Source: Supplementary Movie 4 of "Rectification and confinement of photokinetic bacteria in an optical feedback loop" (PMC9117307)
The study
The authors use E. coli lacking the ATP synthase operon and carrying proteorhodopsin, a light-driven proton pump. Once the cells have used up the oxygen in a sealed chamber 10 µm high, their swimming depends on green light and is faster in brighter light. A camera image of the cells is processed so that each cell becomes a round spot, shifted by a set distance in a chosen direction, and projected back onto the sample as bright green spots on a dim background after a short delay (0.2 s or less).

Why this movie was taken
It tests a radial version of this feedback in which the shift can be aimed at one or two centres, with the geometry changed during the recording. Dark-field microscopy, 10x objective, single panel; bacteria are white spots on black. The projected green light is filtered out and not visible. The medium does not allow growth. Playback is 40x; frame interval not stated. No clock or scale bar is visible in the first and last frames.

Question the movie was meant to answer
How does the spatial distribution of the bacteria change over time as the light geometry is changed, and does the number of cells in view change?

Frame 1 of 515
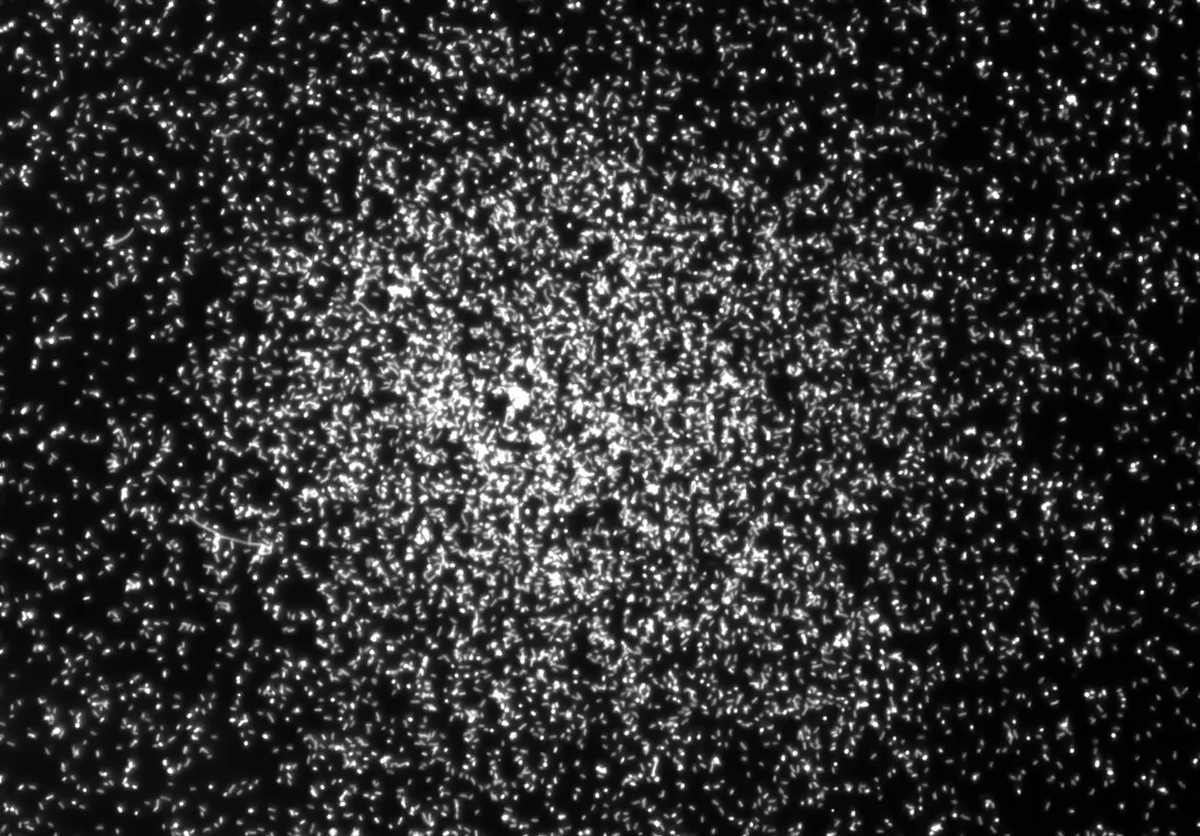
Each E. coli cell here is a swimmer whose motor runs on light. Proteorhodopsin pumps protons out of the cell under green light, and their return through the flagellar motors turns the flagella. With oxygen used up, respiration no longer supplies this proton-motive force; without ATP synthase, a major route for proton exchange is gone, so swimming speed should follow light quickly. The feedback gives each cell a light spot displaced toward a chosen centre. A cell heading that way should sit in brighter light and swim faster than one heading away, so random swimming acquires a net inward drift without the cell sensing a direction. The experiment asks whether moving or splitting the centre redistributes the population.

The population is already uneven: cells crowd into one broad, roughly round accumulation that thins gradually into sparse surroundings, with no sharp edge. Inward drift before recording, balanced by the spreading of swimming cells, probably built it, though one frame cannot show motion. Most cells are separate short rods; the brightest patches near the middle may be overlapping or stuck cells, and a few long filaments, probably undivided cells, lie in the sparser zone. Since growth is prevented, later local increases should reflect movement rather than division.

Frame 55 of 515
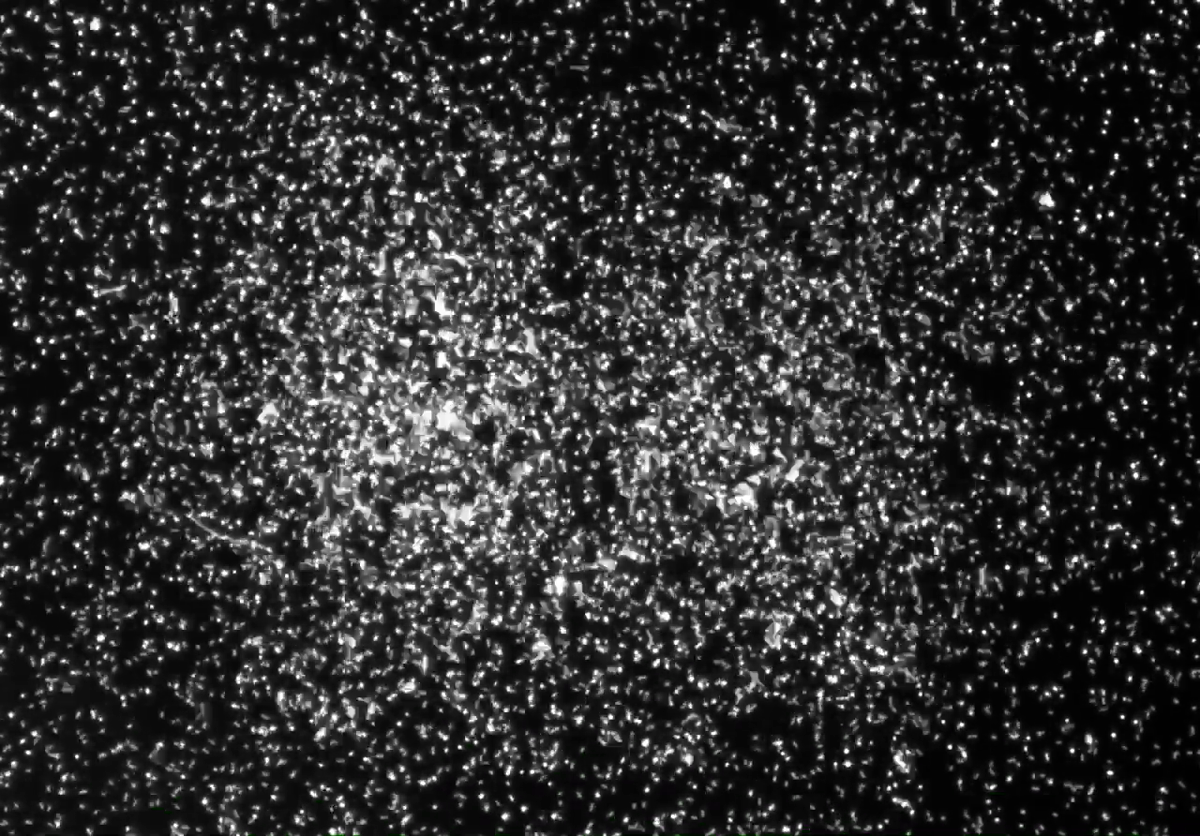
The population is splitting in two: cells are leaving the middle of the single accumulation and gathering on either side of it. The cloud stays whole at first and even looks somewhat more compact. Then a thinner zone opens in its upper middle and extends down through the cloud, leaving a fuller left group and a weaker right group, both still diffuse. The feedback was probably switched to two centres, so a cell near the midline now swims faster when heading toward the nearer one. Drift on each side would then point away from the midline, emptying it first.

Redirected swimming explains this better than death or loss of motility, which would not move cells out of a central strip. Bulk flow is also unlikely, since the long filament left of the cloud hardly moves. The left group's excess may be inherited from the off-centre starting crowd. Compression smearing prevents a reliable count, but no large change in cell number is evident.

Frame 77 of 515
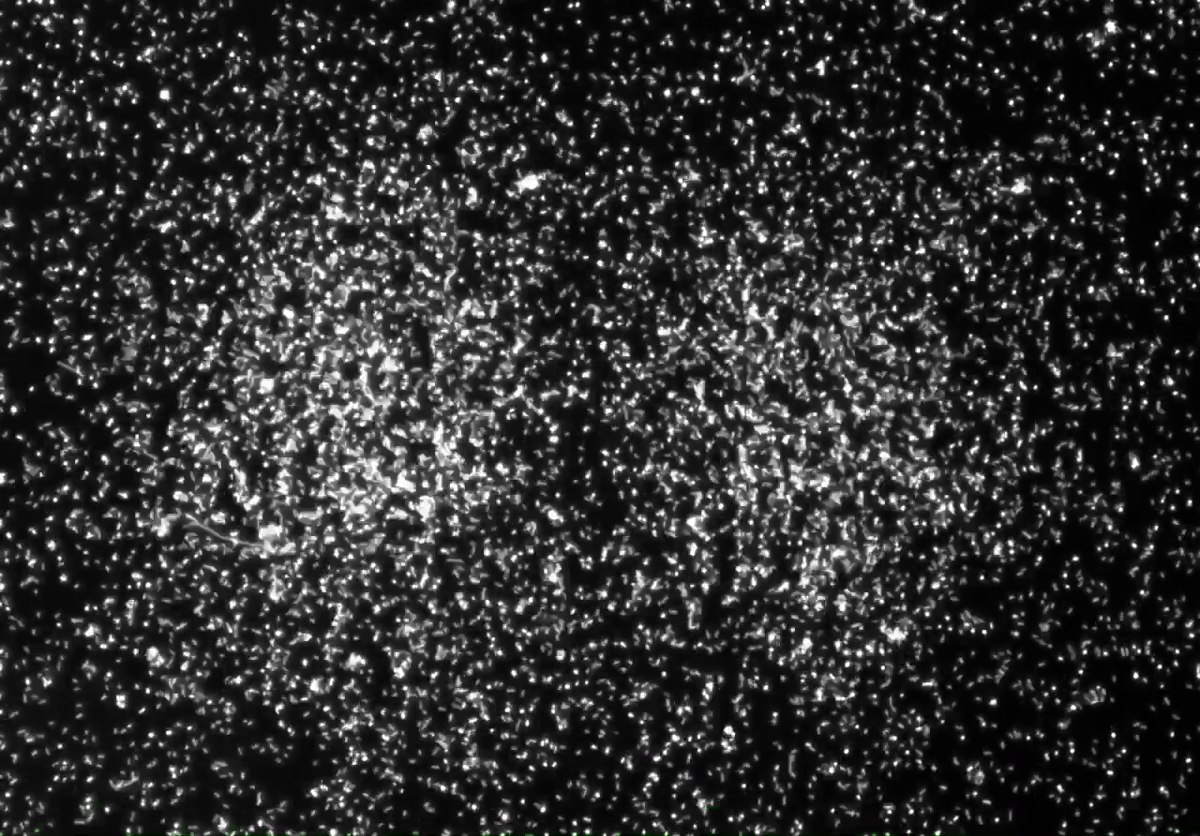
The two groups are still drifting apart, so the split is becoming a separation into two distinct accumulations. The thinned strip along the midline widens gradually. The densest part of the left group shifts outward until it borders the long filament, which stays in place, while the right group also moves outward and becomes easier to distinguish. This fits cells swimming faster on outward headings toward two centres that probably lie farther apart than the halves of the original cloud. A steady shift, rather than a jump, is expected when a small speed bias acts on randomly turning swimmers.

Neither group condenses into a tight spot, and scattered cells remain between them, especially toward the bottom, probably because random swimming keeps opposing the drift and some cells may be poorly motile. Both groups lose a little peak density as they move, but the left keeps almost the same share of the population, about 65% judged by scattered light, so there is no sign that the groups are evening out. No clear change in total number is visible.

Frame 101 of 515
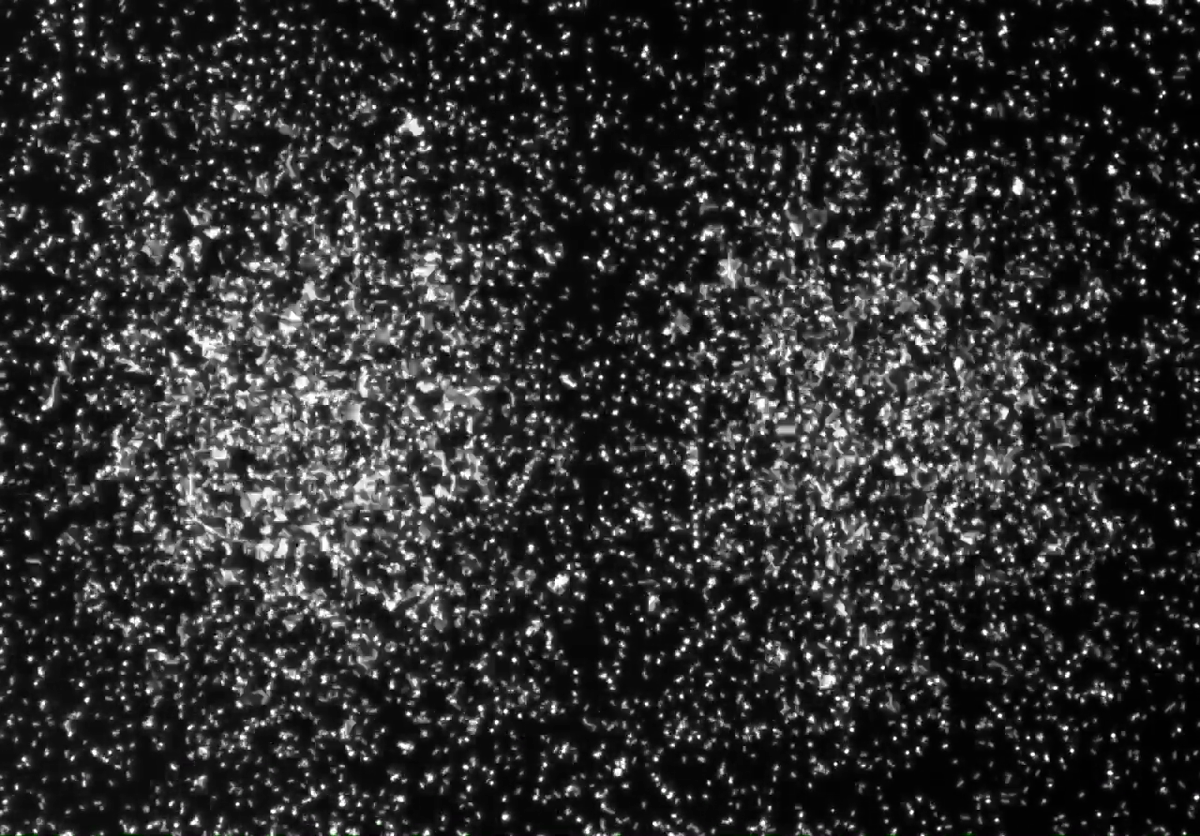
The two groups are now rounding up as well as moving apart, which suggests that each is gathering around its own centre from several sides. The midline empties further along most of its length. The right group shifts outward the most, and its ragged lower extension thins as a rounder, denser crowd forms above it. The left group's dense zone spreads over the stationary filament that it only bordered before. Probably the delayed, displaced light makes cells faster on whichever headings point toward their nearer centre, so drift is inward around each target, not simply away from the midline.

Many single cells scattered over the field also stay exactly where they were, probably stuck to the chamber surface, as their neighbours swim past. With the filament, they provide fixed landmarks everywhere, strong evidence against bulk flow.

The left group remains fuller, and both keep diffuse margins, as expected if random swimming still opposes a modest drift. No clear change in total number is evident.

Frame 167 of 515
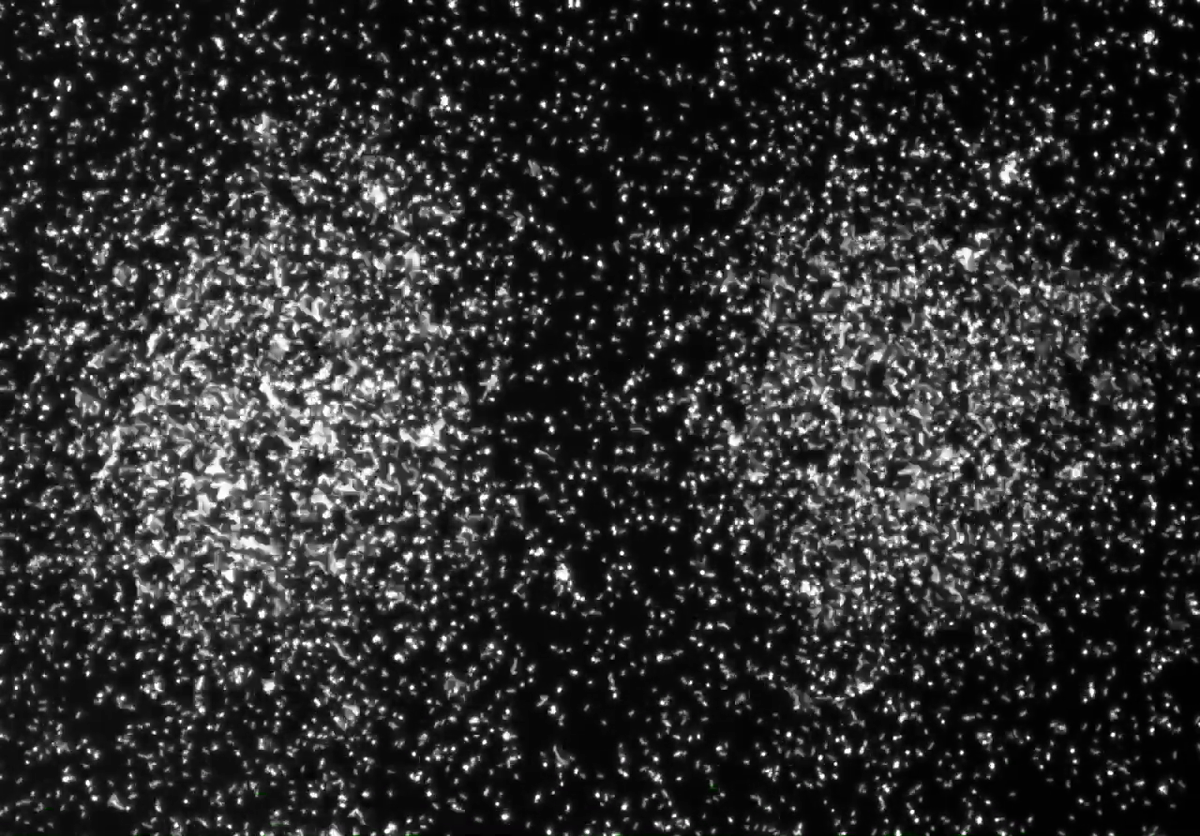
The two accumulations are approaching a balance, with inward drift probably almost matched by the outward spread of swimming cells. Early in the interval the midline keeps emptying and the right group fills into a rounder crowd. After that, both groups hold roughly the same place and breadth, with fluctuating margins and only a slight further outward shift, so redistribution has slowed.

The gap is still not empty. About a third of the cells left there are immobile and probably stuck, so the feedback cannot steer them; the others move, and are probably escapees or cells in transit. A bright clump in its lower part also stays put as neighbours clear away, again arguing against bulk flow.

Each crowd stays broad instead of collapsing onto its centre. The feedback may be set to hold that width: in a companion recording from the same study, a sparser population filled discs that shrank as the chosen confinement radius was reduced. Random swimming should soften the margins, and overlap between neighbours' light spots may weaken the bias further. The left group remains fuller, so little net exchange seems to have evened them out. No clear change in total number is evident.

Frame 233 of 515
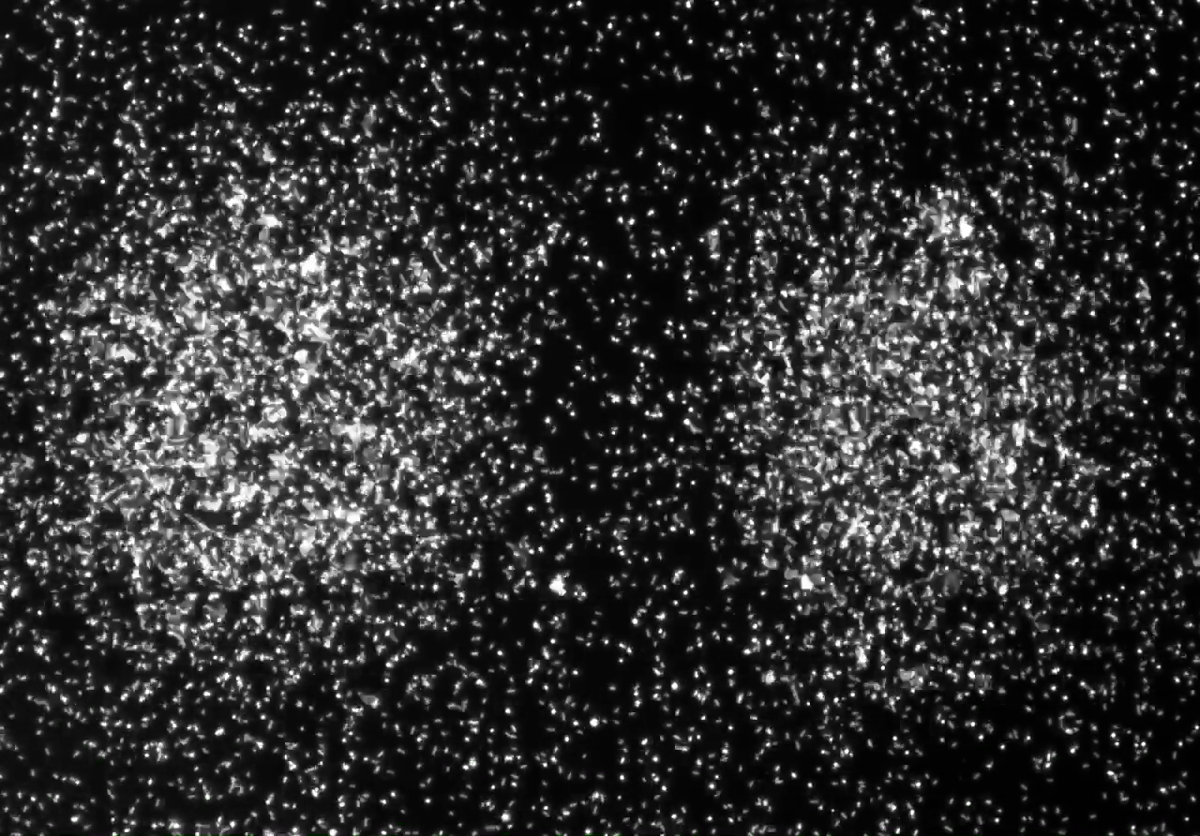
The population is holding a dynamic balance: both crowds keep about the same centres and breadth while their internal arrangement keeps changing. Dense patches come and go within each crowd, and the gap stays sparse without emptying. Inward drift probably still offsets the spread of swimming cells, so the pattern is being actively maintained rather than frozen. The right group may have become slightly more compact, but the change is close to the ordinary fluctuations.

The clump in the lower gap stays put, as do the scattered immobile cells, so bulk flow remains unlikely. By contrast, a bright clump at the right group's upper edge shifts gradually into the crowd, and a clump in the upper left group also wanders inward. These may be loose aggregates pushed by neighbours or driven by their own motile cells.

The left group remains fuller, suggesting little net exchange between the groups. No clear change in total number is evident.

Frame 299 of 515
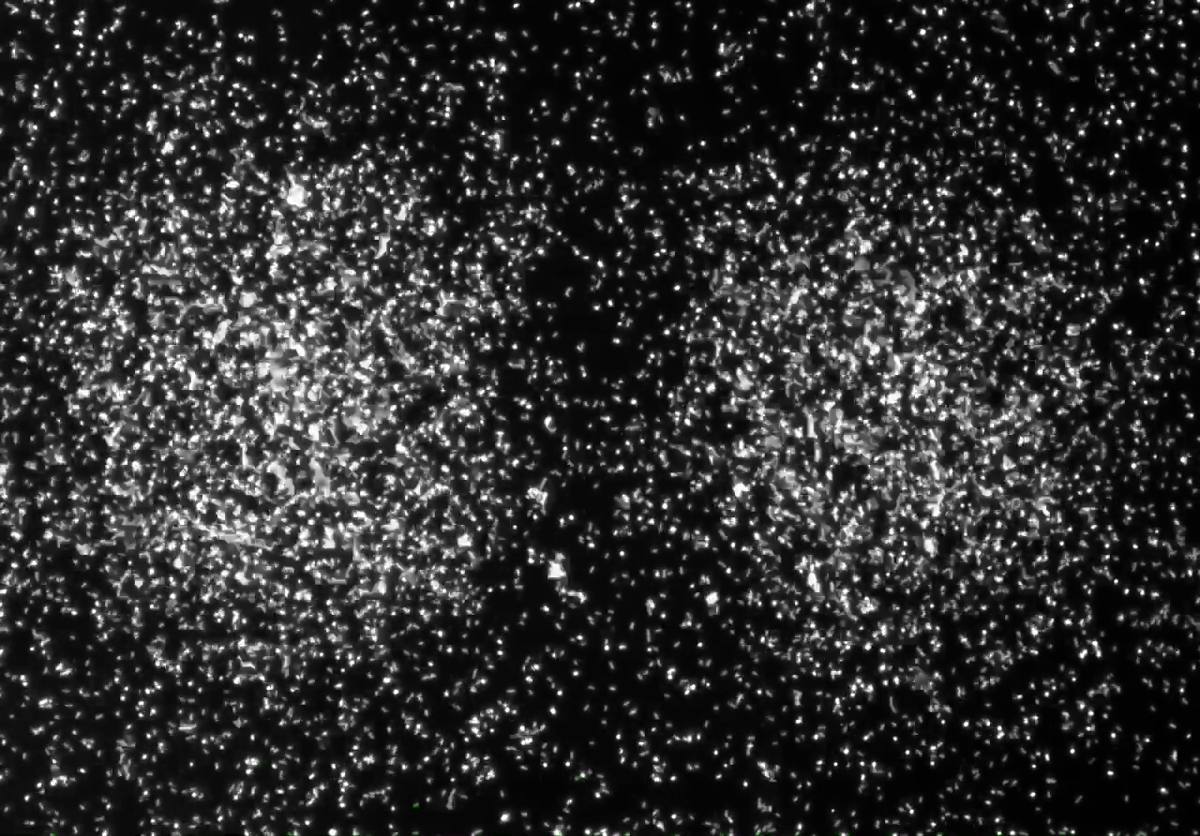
The population holds its two-crowd balance for most of this interval, then shows what may be the start of a new redistribution. Through the early and middle part, the crowds keep their centres and the gap stays sparse, so inward drift still seems to offset random spreading. Late on, the right crowd loosens and its inner margin advances toward the midline, while the left crowd's densest zone also lies nearer the gap.

If this continues, the feedback has probably been switched back to a single centre, making cells in both crowds faster on headings toward the middle. A chance fluctuation remains possible, because the shift is small and the gap is still clear. Weaker drift alone could loosen a crowd, but would spread it outward as well as inward.

The filament in the lower left crowd and the clump in the lower gap stay nearly in place, so bulk flow is unlikely. No clear change in total number is evident.

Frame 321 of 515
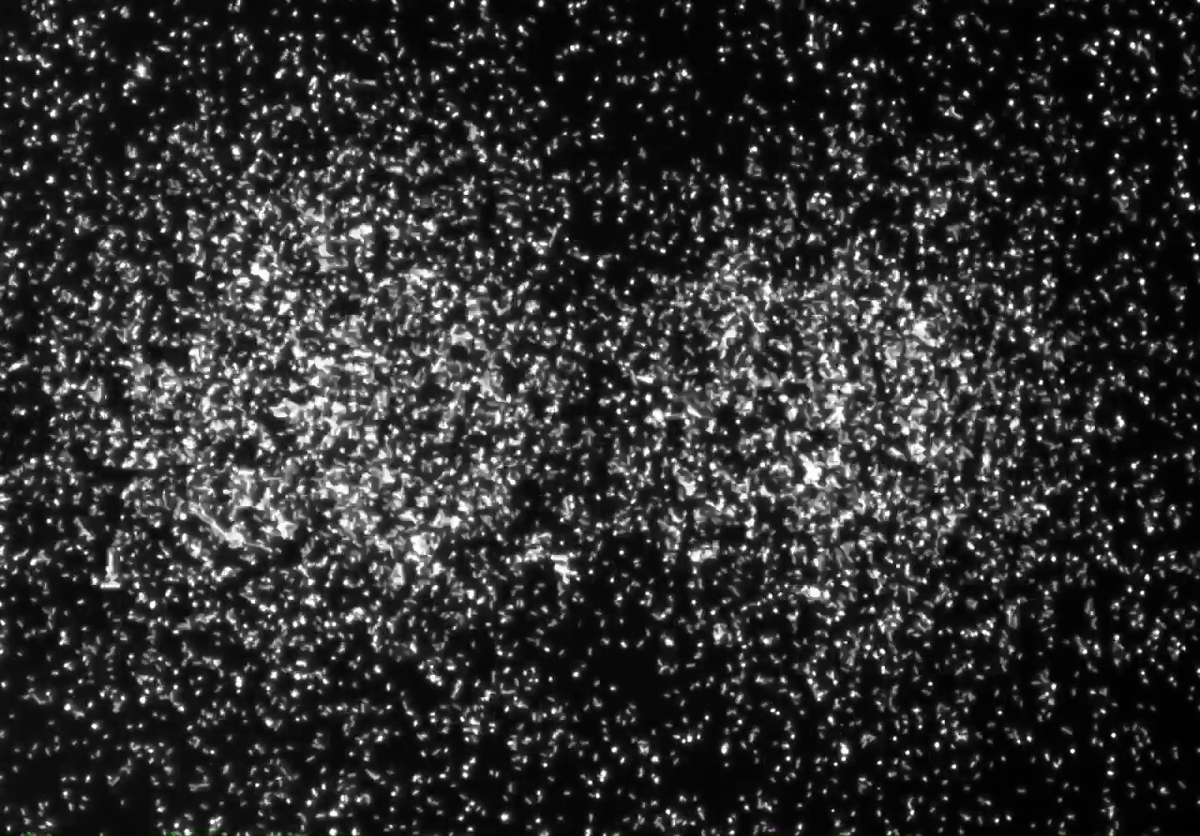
The two crowds are now drifting back toward each other, so the shift seen at the end of the last interval was the start of a real redistribution, not a chance fluctuation. Their facing margins advance gradually until cells nearly bridge the midline at mid-height, while the gap stays open above and below. The right crowd's centre also moves inward and its outer flank thins, as does the left crowd's outer flank to a lesser degree.

Spreading after a loss of feedback would fill the gap but also push the outer margins outward, so a switch back to one central target is the better explanation. Cells on both sides would then swim faster on headings toward the middle, and the gap would close first nearest that target.

The filament in the lower left crowd and the clump in the lower gap stay nearly in place as cells gather around them, again arguing against bulk flow. No clear change in total number is evident.

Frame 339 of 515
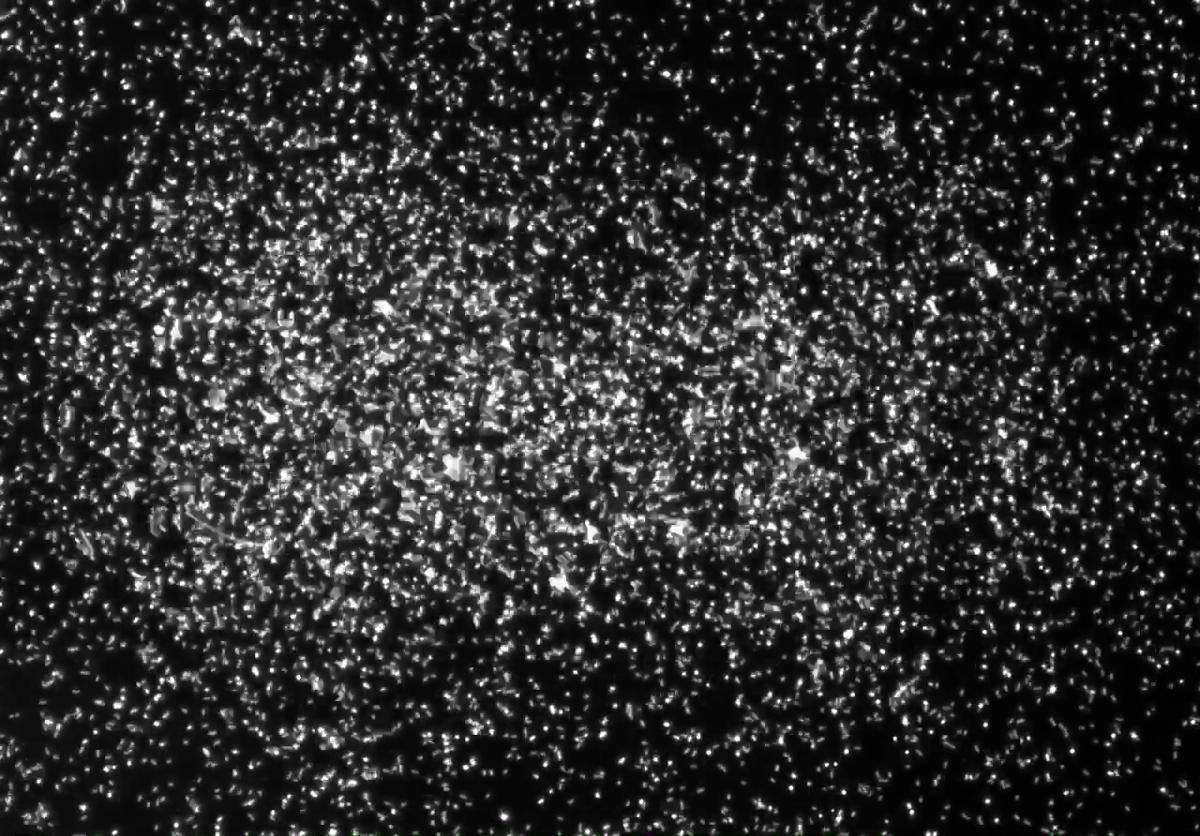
The two crowds have now joined into one wide, flattened accumulation, as cells from both sides swim into the former gap. The bridge forms first at mid-height, then thickens and extends mainly downward until the midline is nearly as full as the right side, though still thinner than the left; a shallow notch persists above. Meanwhile the left crowd's dense zone thins and its bulk shifts inward, and the right crowd loses its separate outline.

This fits drift toward one central target, probably with random swimming now mixing the two populations. Spreading alone could fill the gap and lower the peaks, but the outer flanks also thin and the population as a whole becomes about 8% narrower along the line joining the crowds, which spreading cannot do. The cloud becomes slightly taller at the same time, as cells leave the two compact crowds.

The lower-left filament and the clump near the midline stay almost in place as cells fill in around them, so the merger is not bulk flow. A bright clump in the right crowd moves outward, against the general migration, so it is probably driven by its own motile cells or by local collisions, not carried inward with the crowd. The cloud remains fuller on the left, the side that held more cells. No clear change in total number is evident.

